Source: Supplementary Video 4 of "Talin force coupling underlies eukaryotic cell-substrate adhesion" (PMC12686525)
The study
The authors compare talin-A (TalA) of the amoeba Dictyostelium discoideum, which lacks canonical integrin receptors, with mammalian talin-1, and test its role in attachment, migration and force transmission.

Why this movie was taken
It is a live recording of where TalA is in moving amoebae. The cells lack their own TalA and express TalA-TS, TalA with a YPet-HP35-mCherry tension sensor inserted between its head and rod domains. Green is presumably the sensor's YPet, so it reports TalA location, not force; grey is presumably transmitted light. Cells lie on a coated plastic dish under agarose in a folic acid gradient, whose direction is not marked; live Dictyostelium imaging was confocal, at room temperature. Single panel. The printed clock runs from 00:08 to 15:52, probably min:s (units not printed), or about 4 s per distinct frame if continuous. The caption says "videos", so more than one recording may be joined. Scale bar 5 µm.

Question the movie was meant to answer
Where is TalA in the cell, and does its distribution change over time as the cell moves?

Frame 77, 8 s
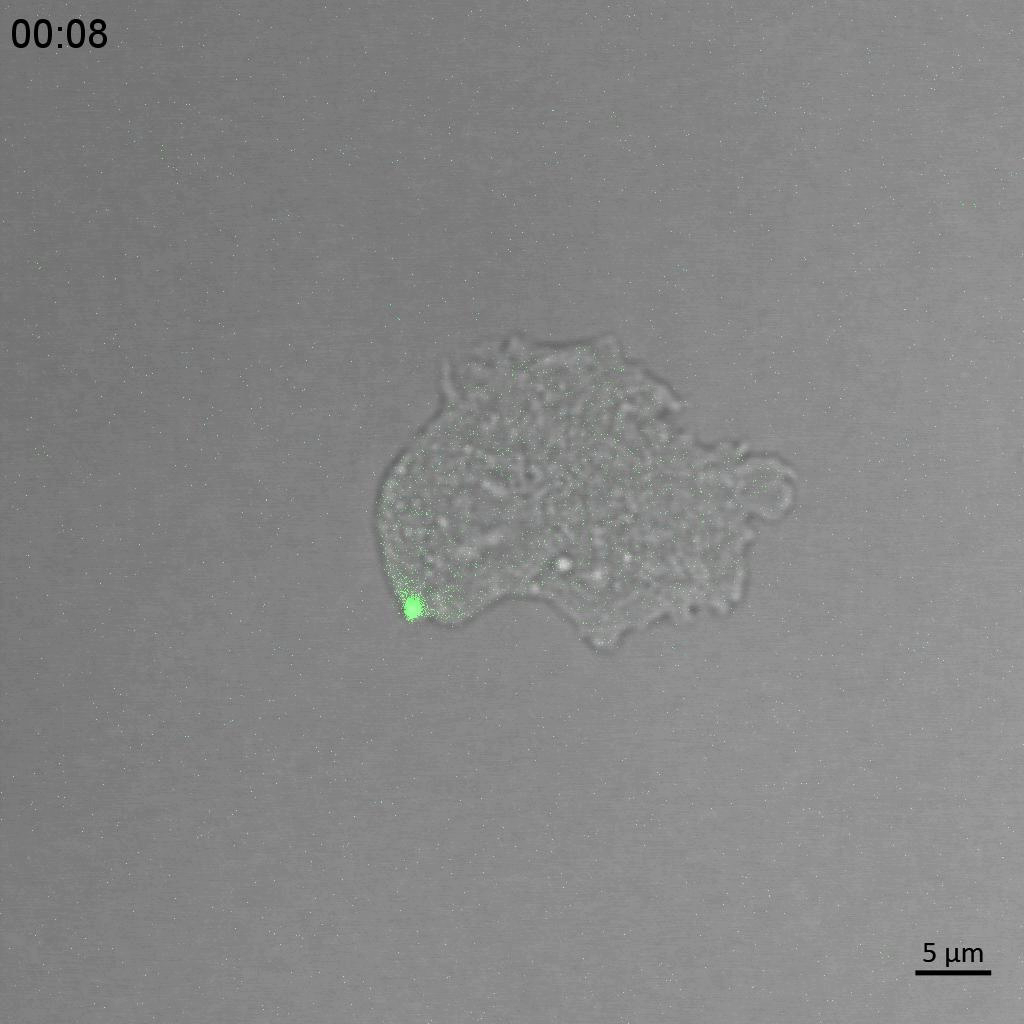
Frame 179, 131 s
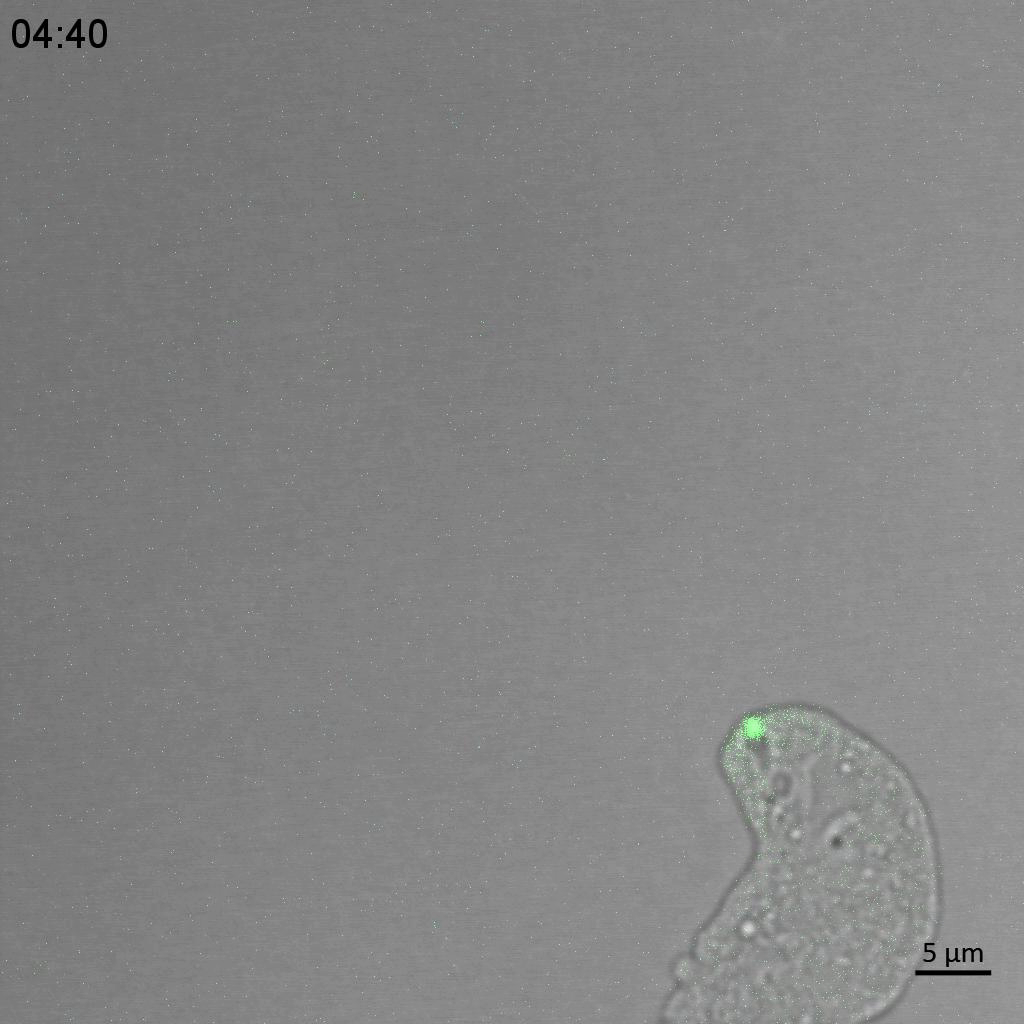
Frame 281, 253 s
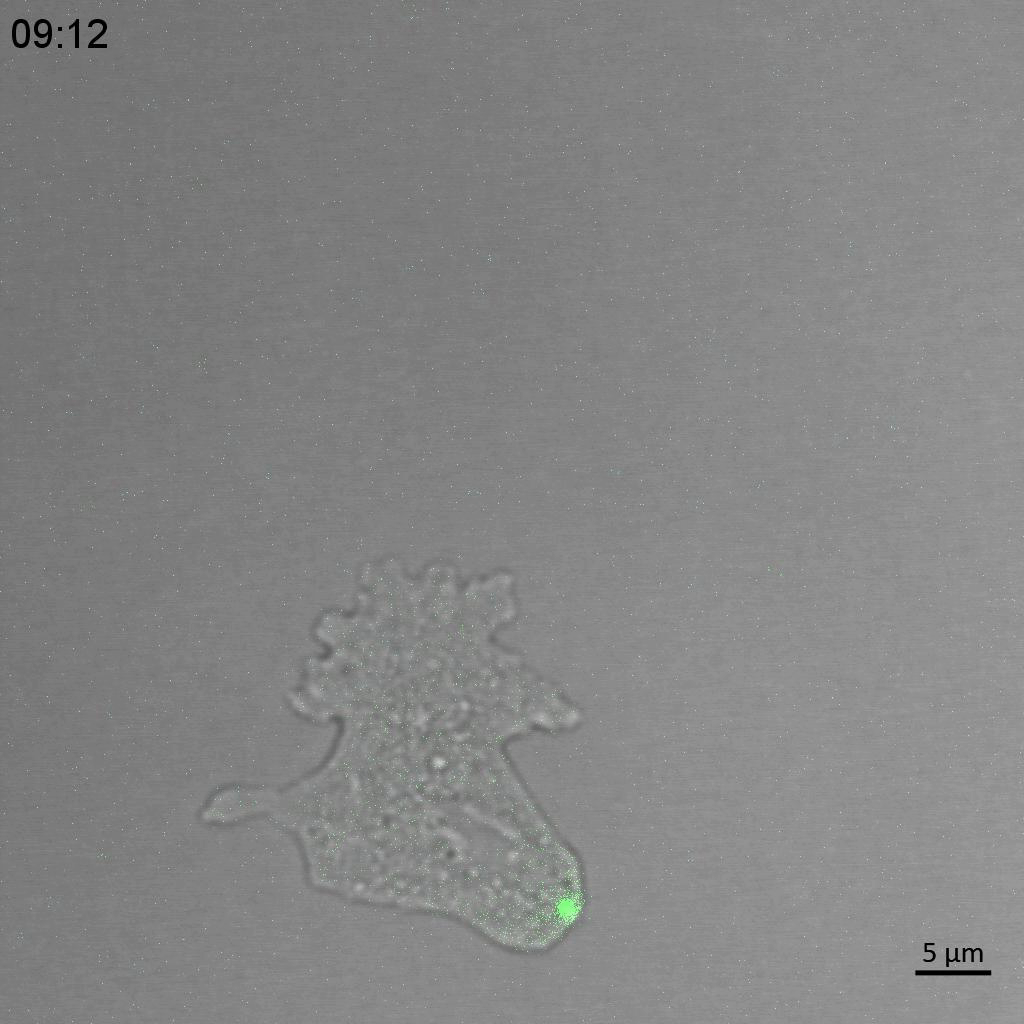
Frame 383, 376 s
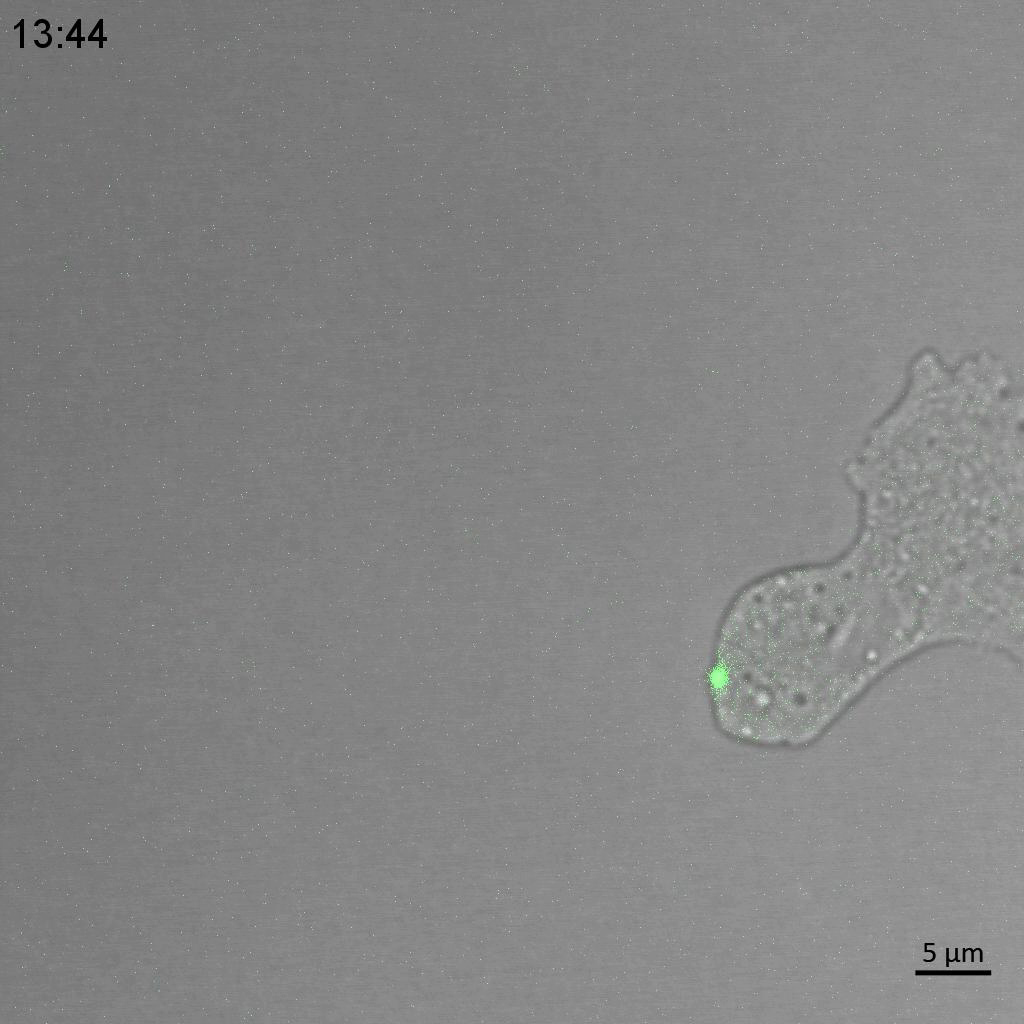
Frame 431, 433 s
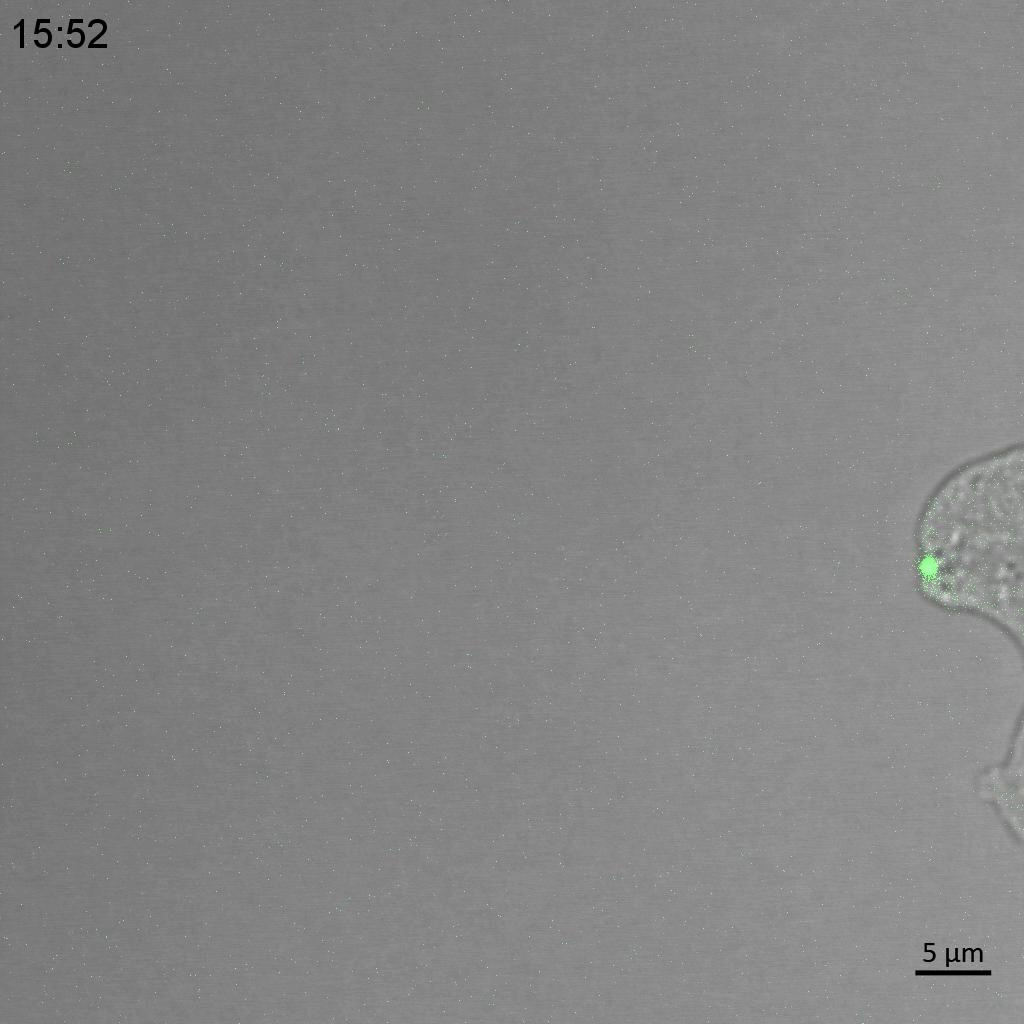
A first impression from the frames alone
One TalA patch per cell outlasts every polarity switch. In both recordings TalA-TS stays in one discrete patch for nearly 16 min of printed time. In the sampled frames it does not split, fully disperse or gain a comparable second patch, although fronts fork, lose and are replaced many times. If TalA were simply recruited to whichever cortex is currently the rear, a new rear lobe should form its own patch while the old one fades. Instead the old patch is kept, as if the rear had a memory. Possible explanations are self-reinforcing recruitment with winner-takes-all competition, a long-lived cortical assembly carried with the cell, or a sensor aggregate; the shape changes argue against a rigid aggregate. The persistence is seen; the mechanism is inferred.

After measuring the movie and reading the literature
One talin spot stays on through every turn
In 2 of 2 crawling amoebae one talin-A spot stayed in the rear part for about 16 minutes of turning, and in the two clearest episodes (one per cell) where another bulge became rearmost, no comparable second spot formed there.

What could not be tested comes first. There is no bleaching, ablation, inhibitor or z-stack data here, only two cells, and neither reverses front and rear where heading could be measured. So 'outlasts every polarity switch' must become 'outlasts turning', and no mechanism is shown.

Within that limit the observation holds. The file joins two recordings of 119 distinct images each, 8 s apart by the printed clock. In 2 of 2 cells one talin-A patch is found in every image, moving at most 2.1 um between images, and nothing else exceeds 0.35 of its peak. A pasted half-bright copy would always have been seen; a 30% copy only about 60% of the time, so faint patches remain possible. Apparent splits are noise on a clipped display, so brightness and inner structure cannot be judged.

Does the patch merely mark whatever is rearmost? In two episodes checked by eye, one per cell (frames 299-347 and 661-715), another bulge became the rear. No comparable spot formed there, and the tail later ended at or near the old patch. Over all measurable points with a displaced rear pole, the brightest pole pixel was at most 0.23 of the patch peak. This disfavours fast recruitment to the geometric rear. Against it, green at the pole is slightly above that at the front, the displayed patch signal falls by 16-21% over each run, and in cell 2 it varies with tail shape. Slow recruitment, or a maintained site with exchanging molecules, stays open.

The best reading is a long-lived talin and actin assembly carried in the rear cortex. The source paper reports a dot with a differently tagged talin, F-actin content, glass contact, and loss on rod truncation, arguing against an inert aggregate; the dot does still form without SibA and without tension. Fig. 5 and Supplementary Fig. 9 were not opened as images.

The persistence is already in the source paper: almost absent turnover, remaining at the rear. Rear memory and front-steered turning are known in Dictyostelium and neutrophils, and posterior talin-A was reported before. What remains new is the tracking and the two displaced-rear episodes. The patch is not parked on the dish: it moves at 83-84% of centroid speed. Its longest pauses, 16 s and 64 s, fall inside those two episodes, which mildly favours temporary holding. That was noticed afterwards, in two cells, and stage drift could not be checked. Whether the patch instructs the tail is inference.

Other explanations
Exclusive shares. 1) A maintained site with exchanging molecules (self-reinforcing, winner takes all): about 17%. For: one patch only, variable signal. Against: the paper's very slow turnover statement. Needs bleaching. 2) Recruitment to the current geometric rear: about 10%. Against: 2 of 2 checked episodes without a new spot. For: patch always in the rear part, weak green excess at the pole over the front; recruitment slower than the one to four minutes of displacement is not excluded. 3) Inert sensor aggregate: about 6%. Against: dots also with TalA-Y (tag elsewhere) and GFP-PaxB, F-actin content, loss in rod-truncated TalA*. For: expression from a plasmid, clipped display, and the dot still assembles in SibA-null cells without tension, so it does not need load. 4) Display or splice artefact: under 2%. Separately, fainter or out-of-plane extra patches are not excluded; epifluorescence of one fixed cell shows one main dot.

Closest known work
Nearest: PMC12686525 (source, main passages opened): persistence of the dot at the rear is already stated. Left as new: tracking, and the two displaced-rear episodes. PMC6449030 (passages opened): TalA along the posterior cortex with myosin II, attributed to stretched actin; I saw no single dot tracked through turns in the passages read. PMC7877599 (passages opened): a roughly 2 min memory of polarity axis in Dictyostelium through cGMP and rear myosin; same idea, different molecule. PMC8595366 (passages opened): polarized neutrophils often steer into a U-turn and have a myosin-dependent refractory rear; different cell. PMC10983970 (passages opened): dynamic PaxB ventral adhesions with TalB and VinB; a different structure. PMC3192770 (abstract in search only): stretched rear actin binds the myosin motor domain.

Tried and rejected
Second patch: none comparable, but the control detects 30% copies only about 60% of the time. Splitting: apparent double maxima are clipped-plateau noise. Front-rear reversal: none found where measurable. Constant brightness: dropped (clipping, decline, border losses). Permanently fixed anchor: not supported, the patch travels at 83-84% of centroid speed. Counting all nine computed pole-displacement runs as events: dropped, only two were confirmed by eye. One script gave no output and was rerun as a check.

